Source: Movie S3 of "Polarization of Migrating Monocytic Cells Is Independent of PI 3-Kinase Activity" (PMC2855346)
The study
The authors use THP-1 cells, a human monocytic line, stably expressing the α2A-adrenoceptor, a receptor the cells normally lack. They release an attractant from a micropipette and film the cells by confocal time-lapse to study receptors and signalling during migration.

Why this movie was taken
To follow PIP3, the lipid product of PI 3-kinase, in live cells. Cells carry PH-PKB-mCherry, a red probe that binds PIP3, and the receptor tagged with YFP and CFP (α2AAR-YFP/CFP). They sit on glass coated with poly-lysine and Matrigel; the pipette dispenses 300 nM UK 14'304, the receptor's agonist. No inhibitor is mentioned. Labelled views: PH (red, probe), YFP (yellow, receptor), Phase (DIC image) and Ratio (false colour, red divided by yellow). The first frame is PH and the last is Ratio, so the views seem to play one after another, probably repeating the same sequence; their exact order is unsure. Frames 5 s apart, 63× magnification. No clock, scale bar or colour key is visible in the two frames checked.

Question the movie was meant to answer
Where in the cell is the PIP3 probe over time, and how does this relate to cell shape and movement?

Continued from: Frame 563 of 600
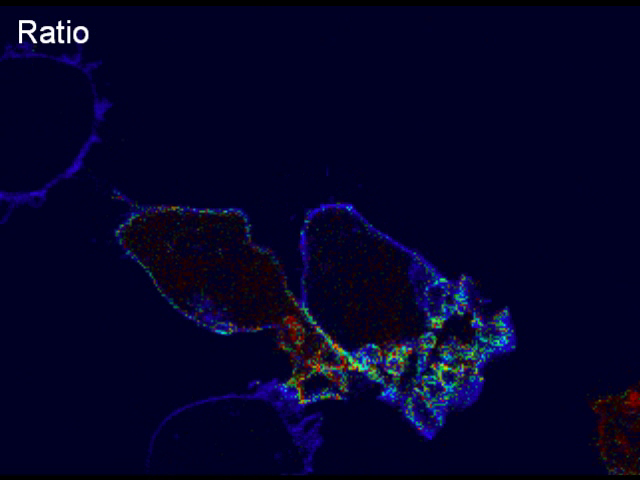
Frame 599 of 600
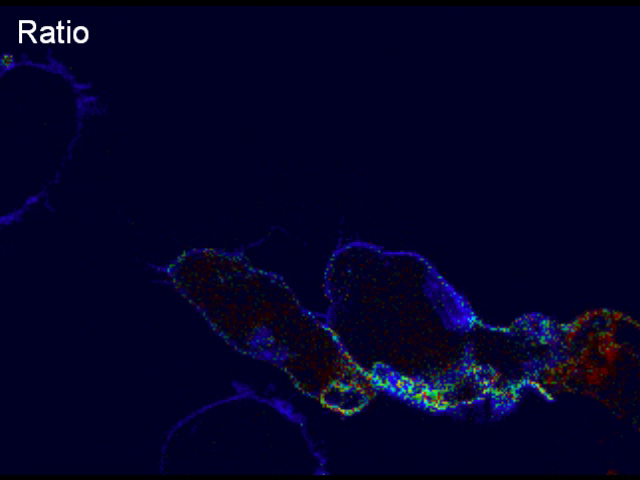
The trailing cell builds its front around a large, fluid-filled compartment while its rear is pulled in, so it ends as a compact migrating cell. The compartment starts ahead of its forked sheets: around 04:00 a patch of ruffle becomes an open, probe-rich curl, which looks like a complete ring in this section about five seconds later. Over the next 20 seconds the front gathers around this ring, which keeps a high PH-PKB/receptor ratio and ends at the leading tip, matching the round space in the transmitted view. This favours a PIP3-rich macropinocytic cup forming from a curling ruffle, although sealing above or below the section is not visible. Two smaller probe-lined rings inside the lobe fade meanwhile.

The trailing cell's rear loses much of its remaining probe as it advances: its rim ratio falls by nearly half, though it stays above that of the leading cell. Its receptor signal dims too, so lifting from the focal plane or bleaching may contribute to the loss.

The leading cell replaces its convoluted sheets with a narrow lobe that meets or overlaps the entering cell, which has extended its own process. The lobe has only mixed ratios; the strongest patches lie along the ruffled lower flank. Across the movie, PIP3 is biased toward active fronts, but in transient patches. It probably supports protrusion and ruffling, but this movie cannot show that it steers them.

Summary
The agonist UK 14'304 activates α2A-adrenoceptors on these THP-1 cells. Gi and PI 3-kinase then probably raise PIP3 locally, supporting Rac-driven actin assembly. The movie shows one episode of nearly five minutes as four successive, matching views; times follow the transmitted-light clock.

At 00:00 the cells are mostly round, but the trailing cell has a PIP3-probe-rich protrusion on the side away from the pipette. Within 25 seconds it is mostly lost, and both main cells ruffle on the agonist-facing side. By about 00:45 the leading cell has a thin lamella, and its body follows from about 01:00. By 02:15 the trailing cell has stretched into a fork. From about 02:35 one lobe of the fork retracts, the other slides along the neighbour, and the rear is pulled in, probably by myosin. The leading cell repeatedly folds and replaces its front sheets. By 04:45 it meets or overlaps a cell converging from beyond the pipette. The receptor stays around the whole cell edge, so polarity probably arises downstream of it.

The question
Partly answered. PH-PKB is mainly at the membrane and becomes biased toward active fronts as the cells elongate (frames 1–150). Ratio frames (451–599) show that some of this exceeds membrane folding: the early protrusion, the winning lobe and several ruffles are high relative to the receptor. The leading cell's rear-rim ratio falls from about 0.4 to 0.1–0.2 while its front rises from about 0.35 to 0.6. The match with movement is loose. High-ratio patches are transient, some sheets and folds stay low, and the trailing cell's rear advances with a moderate rim until about 03:30, fading afterwards. The leading cell's cytoplasmic probe also falls, so capture of free probe by ruffles may help empty its rear. Thin-lobe cytosol and the missing scale limit the reading. In the study's companion wortmannin movie the probe stays mostly cytoplasmic (rim about 0.5–0.7 of the interior, against about 7 times in this leading cell at the start), so rim binding probably does need PI 3-kinase; cells there still ruffle. With few cells and no inhibitor here, causation is untested, and neutrophils can polarise and migrate without PI 3-kinase activity [PMC2518103].

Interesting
1. The first high-PIP3 protrusion touched another cell, away from the agonist, and was mostly gone within about 25 seconds (frames 451 onward). Contact may activate PI 3-kinase, or this may be spontaneous; neutrophils polarise such probes in random directions under uniform attractant [PMC4739120]. The enrichment is fairly secure, its cause is not. Test: film isolated and touching cells before and after agonist release, with a PIP3-binding-dead probe as control.

2. Receptor-lined rings seem to pass through a PIP3-rich stage. The leading cell's large flank ring is probe-rich around 03:00–03:20 and loses the probe by 03:40, while its receptor lining lasts to the end. The trailing cell's final ring forms from an open, probe-rich curl around 04:00 and stays high. They are probably macropinocytic cups or macropinosomes at different stages; moderate confidence. Test: fluorescent dextran, z-stacks and PI 3-kinase inhibition.

3. After the pipette is drawn back, the leading cell first re-aims, then extends toward the approaching cell instead. Contact may override the gradient, or the gradient may have changed unseen; low confidence. Test: image a tracer dye in the pipette and move the tip with and without neighbours.

